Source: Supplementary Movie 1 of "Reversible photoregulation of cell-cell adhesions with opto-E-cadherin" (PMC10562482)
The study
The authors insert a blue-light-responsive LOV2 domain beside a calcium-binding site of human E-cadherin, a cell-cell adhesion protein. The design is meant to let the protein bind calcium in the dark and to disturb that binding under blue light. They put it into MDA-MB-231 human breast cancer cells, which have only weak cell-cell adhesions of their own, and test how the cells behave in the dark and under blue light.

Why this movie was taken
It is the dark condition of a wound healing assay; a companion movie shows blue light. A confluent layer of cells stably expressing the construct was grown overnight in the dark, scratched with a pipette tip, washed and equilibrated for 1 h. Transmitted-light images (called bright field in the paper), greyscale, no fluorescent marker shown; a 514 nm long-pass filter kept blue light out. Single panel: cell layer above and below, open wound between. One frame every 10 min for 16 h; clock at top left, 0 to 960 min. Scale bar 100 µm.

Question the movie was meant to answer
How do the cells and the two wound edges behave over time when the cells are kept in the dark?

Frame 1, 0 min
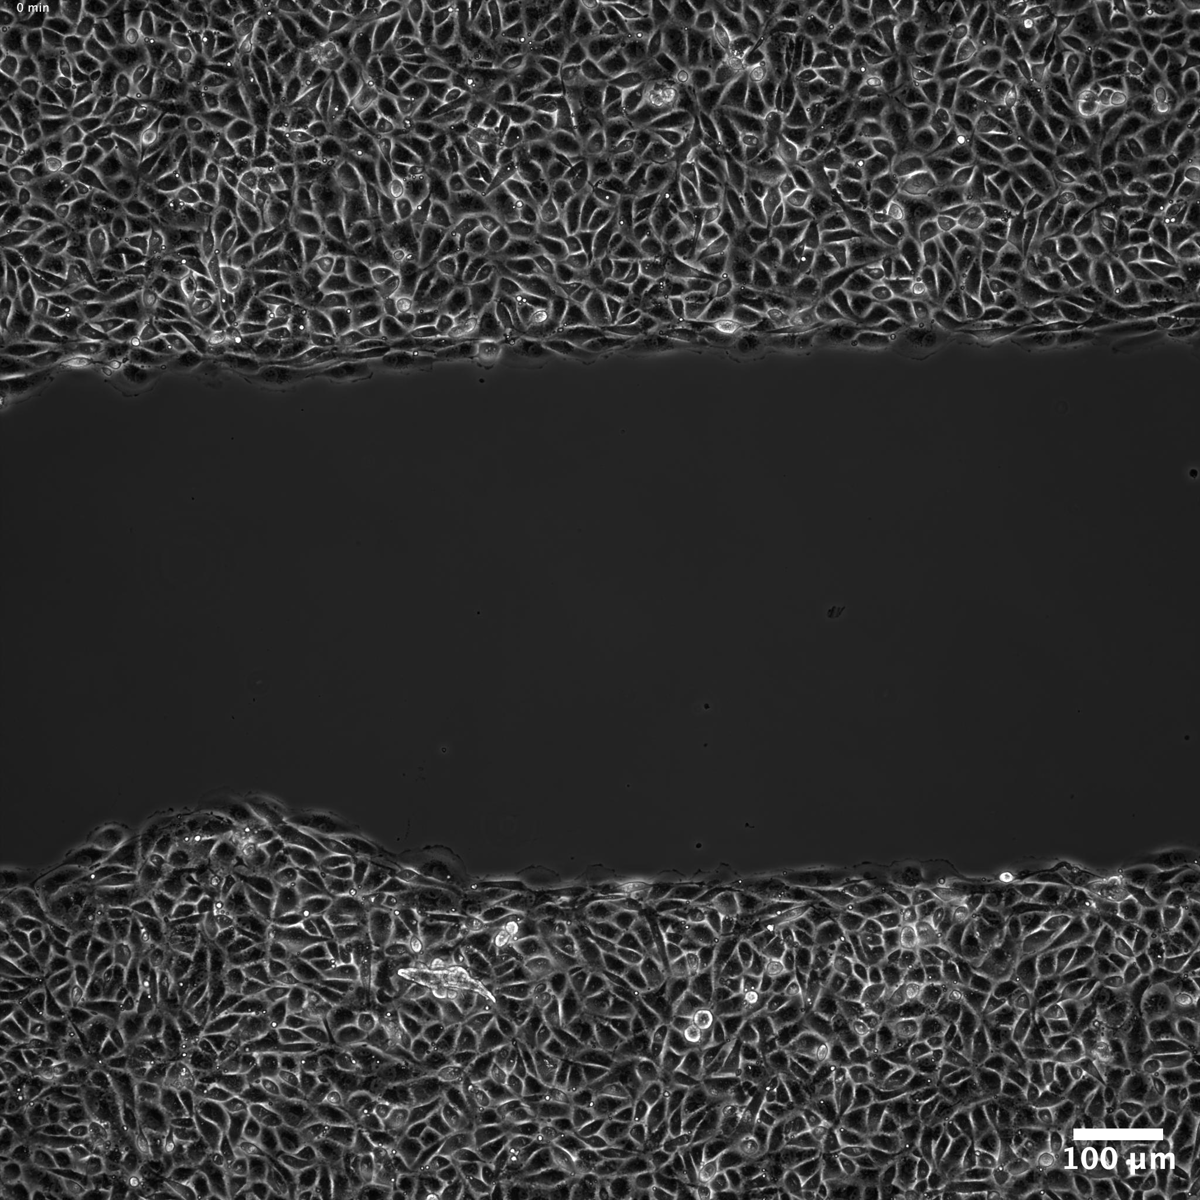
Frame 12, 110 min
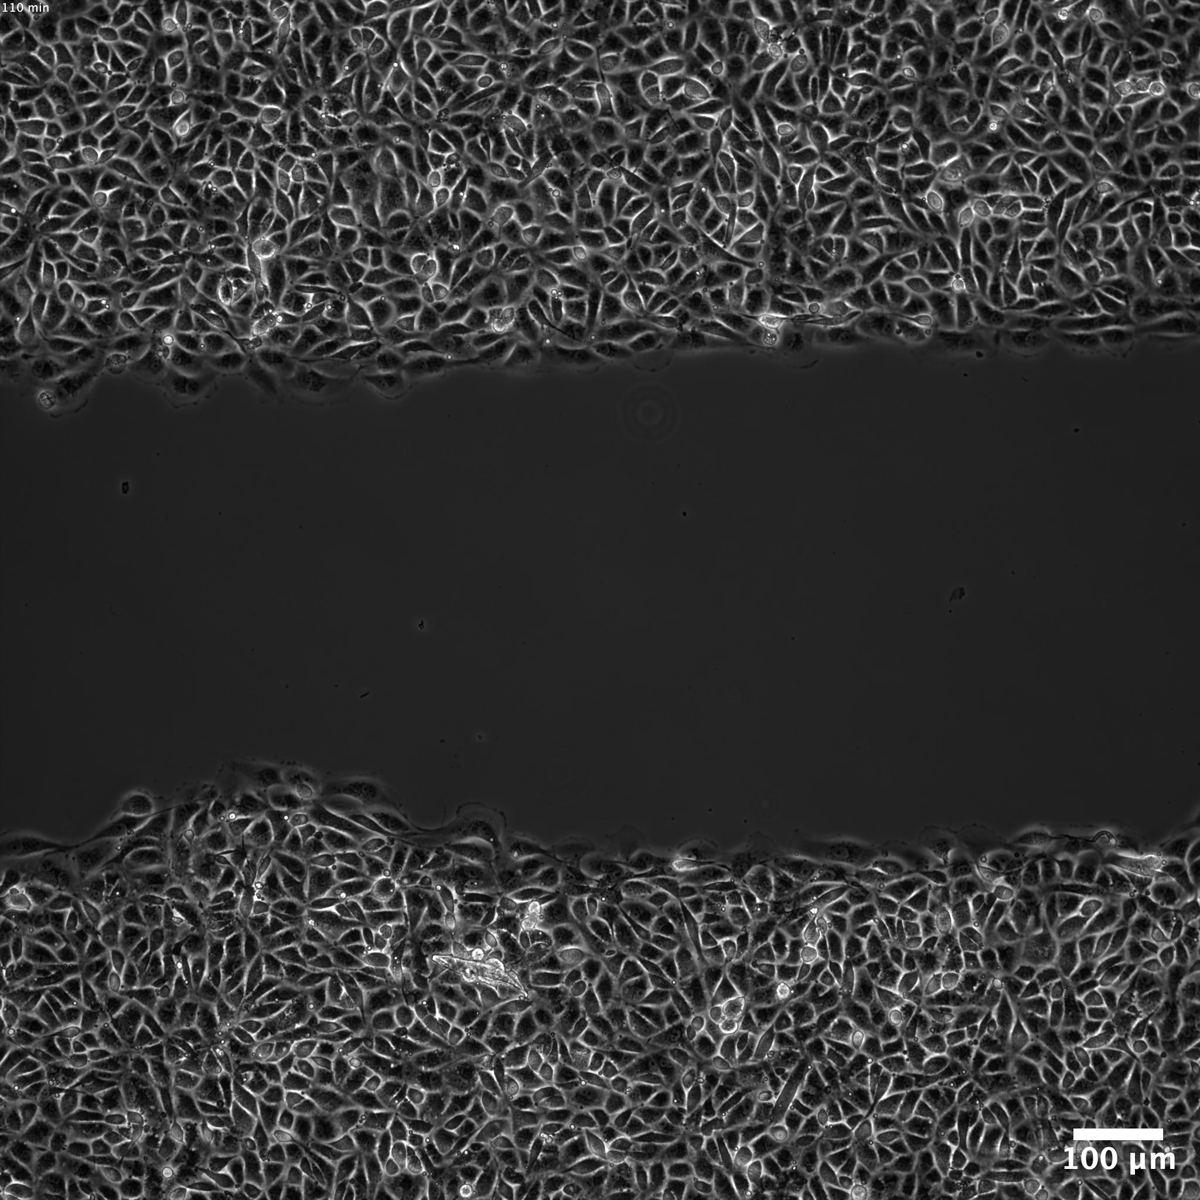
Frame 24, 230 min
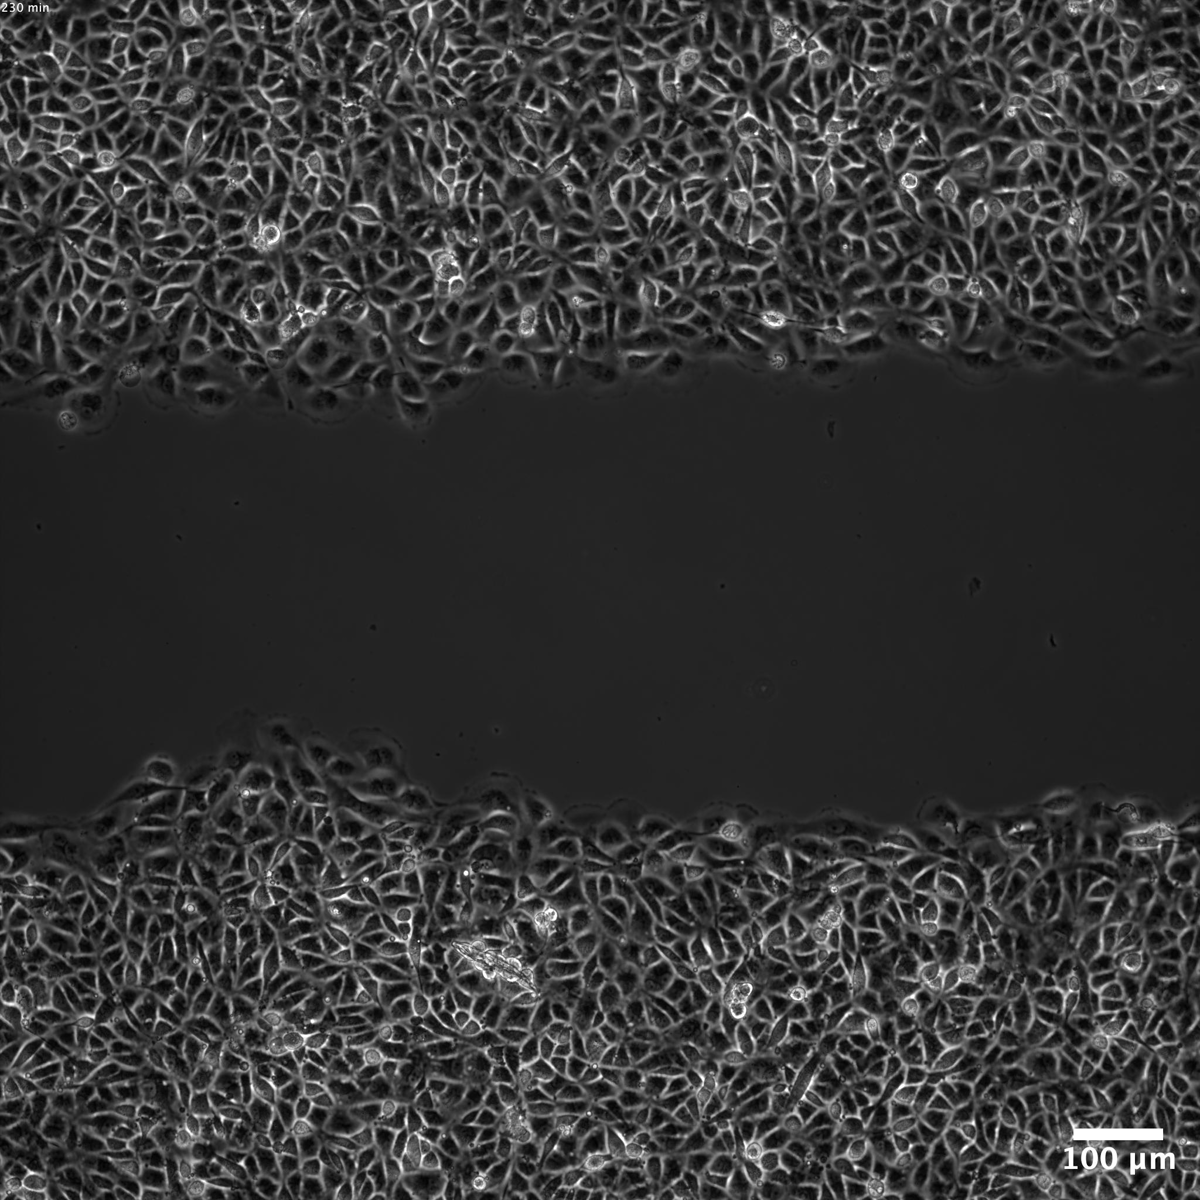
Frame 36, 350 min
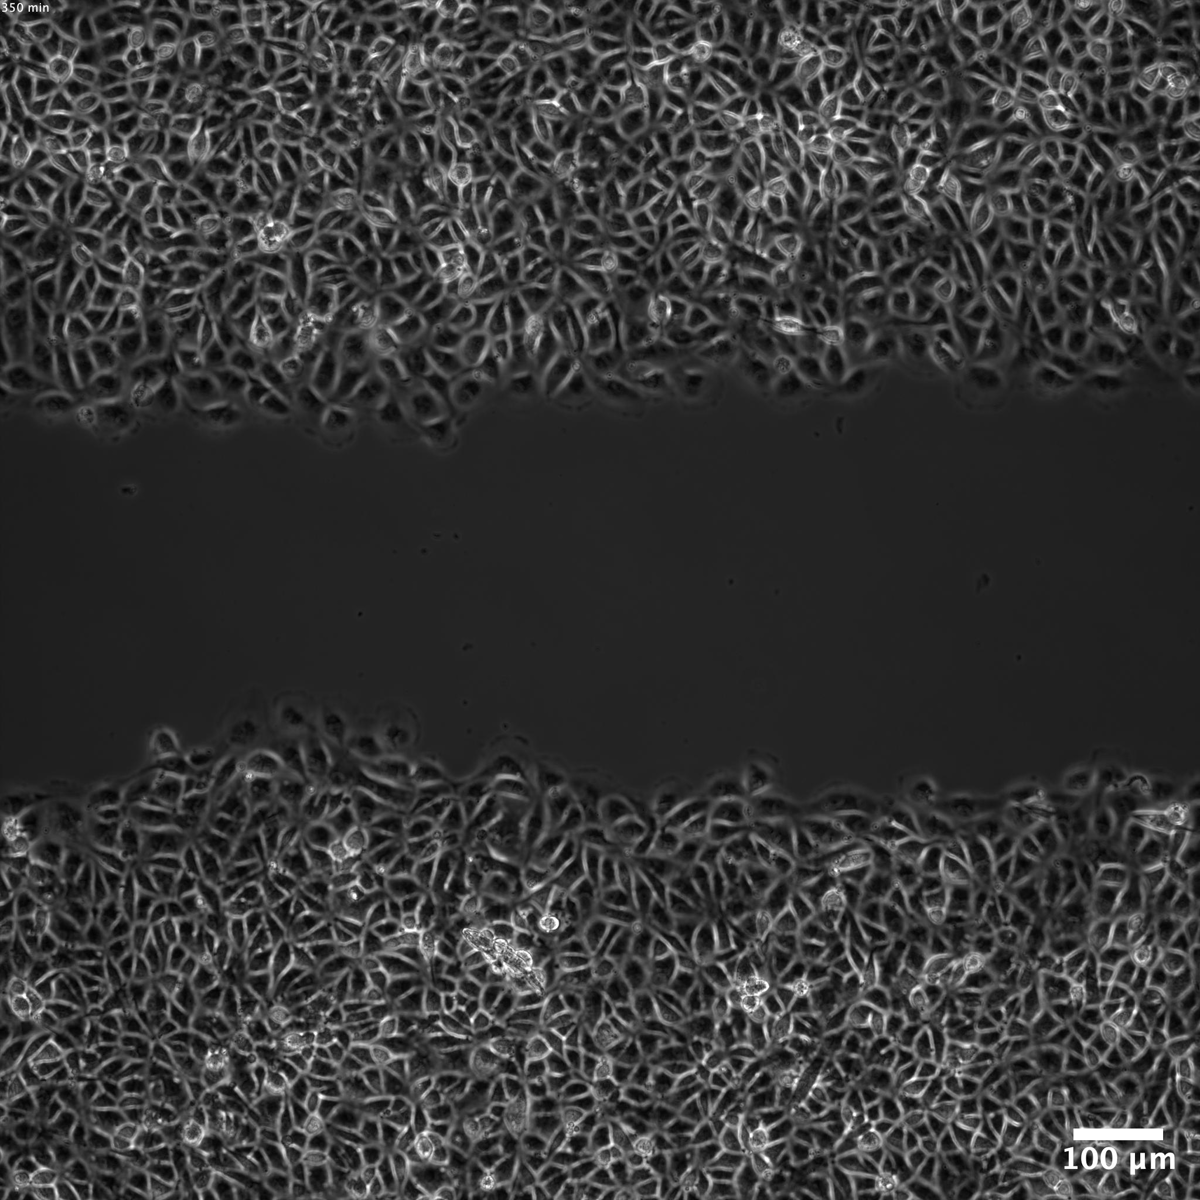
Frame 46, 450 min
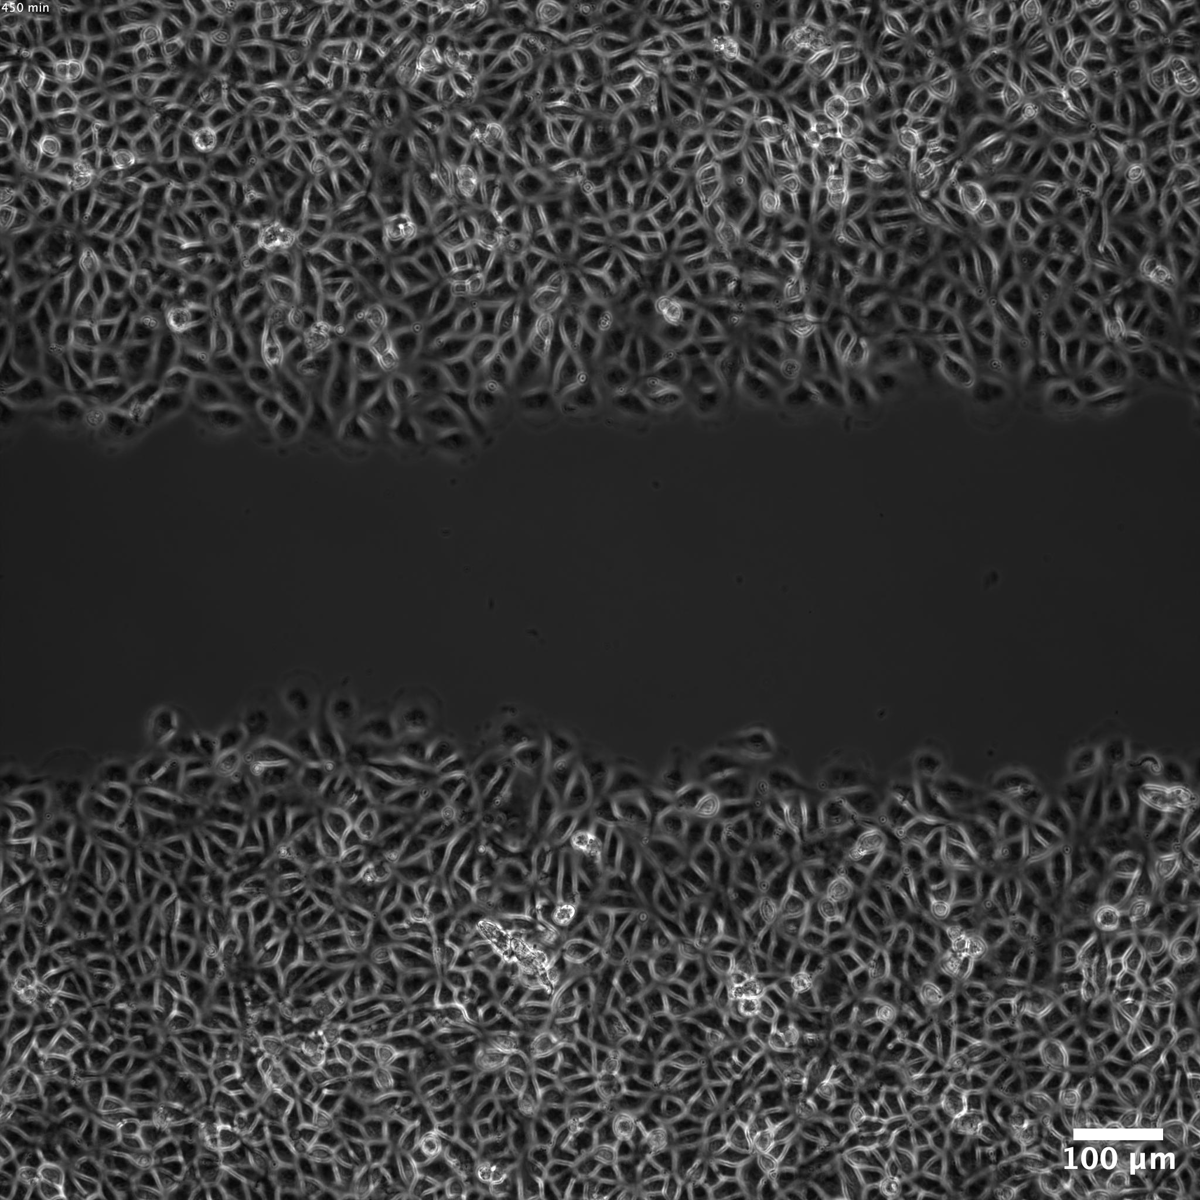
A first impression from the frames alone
The most independent lower leader seems traceable to one stretched, bright edge cell, which domes for hours before it leads. SEEN: A phase-bright cell lies flattened along the fresh cut (frames 1-11), shortens (12-14), sits as a dim dome in the front row (about 14-33), then pushes into the gap (36-46). It then surges and stalls, and ends as a bright spindle beside the bulge (75-97). Identity is inferred from continuity of position across sampled frames. The notes follow the leader only from about 350 min. INFERENCE: Its independence may be a lasting trait, such as scratch damage, weak spreading or low construct level, rather than a role assigned by position. A poorly attached cell would lead by escaping restraint, not by pulling followers. ALTERNATIVE: an ordinary edge cell freed by chance, or a swap with a neighbour.

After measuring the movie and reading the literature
A bright cell slips past its neighbours
One bright, stretched cell lying behind the thin leading rims of its neighbours at a fresh cut rounds up, slips between two of them about 5.7 hours into the film, leads for about four hours and is overtaken; whether its early look had anything to do with leading could not be tested.

What cannot be tested comes first. The reader asked whether one leader's independence is a lasting trait. That needs construct or junction fluorescence and many wounds; neither exists here, and I did not survey every edge cell. The cause therefore stays open.

What is seen concerns one cell in one movie. The bright spindle on the fresh cut, the dome, the cell that pushes into the gap and the bright spindle at the end are the same cell (track). So the reader's uncertain identity link is right.

Its history differs from the description. Neighbours' thin lamellae reach ahead of it from frame 1 and a spread cell lies in front of it by frames 12-16, so it is not simply a front-row cell. The left half of the spindle collapses within one interval (frames 11-12); a process on the right probably stays behind as a small round body. From about frame 22 a lamella spreads beyond the front cells while the body sits in the gap; it passes at frames 34-36. It leads, stalls, and the cell behind draws past it at frames 59-66. It is not the most independent leader: its peak of 43-53 px is matched by two other sites and exceeded on the bulge.

I prefer release from crowding followed by leadership through position, at about 0.55. Measurements against this: while still behind, the cell already advanced slightly faster than the front (3.0 against 2.5 px per frame), and it sped up again late without a new release. I also did not measure how far ordinary front cells lag the edge.

For a lasting trait, the evidence is mixed. Of three bright or domed cells followed on the right lower edge, two reached the front and one stayed embedded. Of three other leaders traced back, one in the dark and two under blue light, none began stretched and bypassed, though the dark one was compact and haloed early. The line is monoclonal, which limits the low-construct idea but does not exclude it. Focus drift makes late brightness uninformative.

The source paper describes a stable, coordinated front and population measures; I found no single-cell history there, nor in the supplement passages and wound figure checked. The nearest opened papers already show that leadership can depend on cells behind and that followers can take over. What is new is one traced example, of modest interest.

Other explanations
(a) Lasting weak adhesion, weak spreading or low construct level: about 0.25, untested. For: it stays compact and repeatedly rounds to f97; it is loosely joined at f72-85; a second, mildly domed spindle near (1040,820) was also among the front cells; the leader near x=165 was also compact and haloed from about f4-8. Against: a brighter cell near (1115,880) stayed embedded through f48; the x=165 cell was at the free edge, not stretched and trapped; the line was sorted as single cells, which limits but does not remove cell-to-cell variation. So of 3 bright or domed cells followed on the right lower edge, 2 reached the front and 1 did not: this neither supports nor excludes a bias.
(b) Scratch damage: about 0.12. For: bright and stretched on the cut, possible shed piece. Against: survives 16 h and moves well. Sublethal damage not excluded.
(c) Chance freeing of an ordinary edge cell, with no role for crowding: about 0.06; hard to separate from the best explanation.
(d) Identity swap or mitosis: about 0.02 together; not seen in the track.

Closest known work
Nearest opened: PMC6110746 (passages): in MDCK wounds, leaders emerge where cells 2-6 layers behind show raised traction, before leaders show phenotypic traits. Same question of what precedes leadership. Differs: force-selected margin leaders with a territory; here one cell behind its neighbours' lamellae passes between them and leads briefly. Forces were not measured here, so that mechanism is neither tested nor excluded.
PMC5664975 (passages): review; front position and leader function are separable, a follower can take over the lead in border cells, and relative position is unstable in neural crest. Same: rank exchange. Differs: other systems.
Abstract only: PMC11360141, cell intercalation model in Xenopus leader and follower rows; PMC2656544, E- or P-cadherin in MDA-MB-231.
What is left as new: only the traced history of one cell in an opto-E-cadherin sheet. Six searches found no identical history, but they match titles and abstracts only.

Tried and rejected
Identity swap: rejected at single-frame steps at f11-12 and f34-36. 'Most independent': rejected by edge peaks. Brightness as predictor: tried on 3 bright or domed cells on the right lower edge (2 reached the front, 1 stayed embedded), inconclusive. The spot near (1005,875) is gone by f6 and was not counted. The embedded cell's late track (after f48) is partly obscured by debris. Back-tracing of 1 other dark leader and 2 blue-light breakaways found 0 of 3 with the stretched, bypassed start, but the dark one was compact and haloed early. Not done: automated survey of all leaders; lag of ordinary front cells; fluorescence (none in the movie). The edge segmentation fails after about f90 and was not used there.

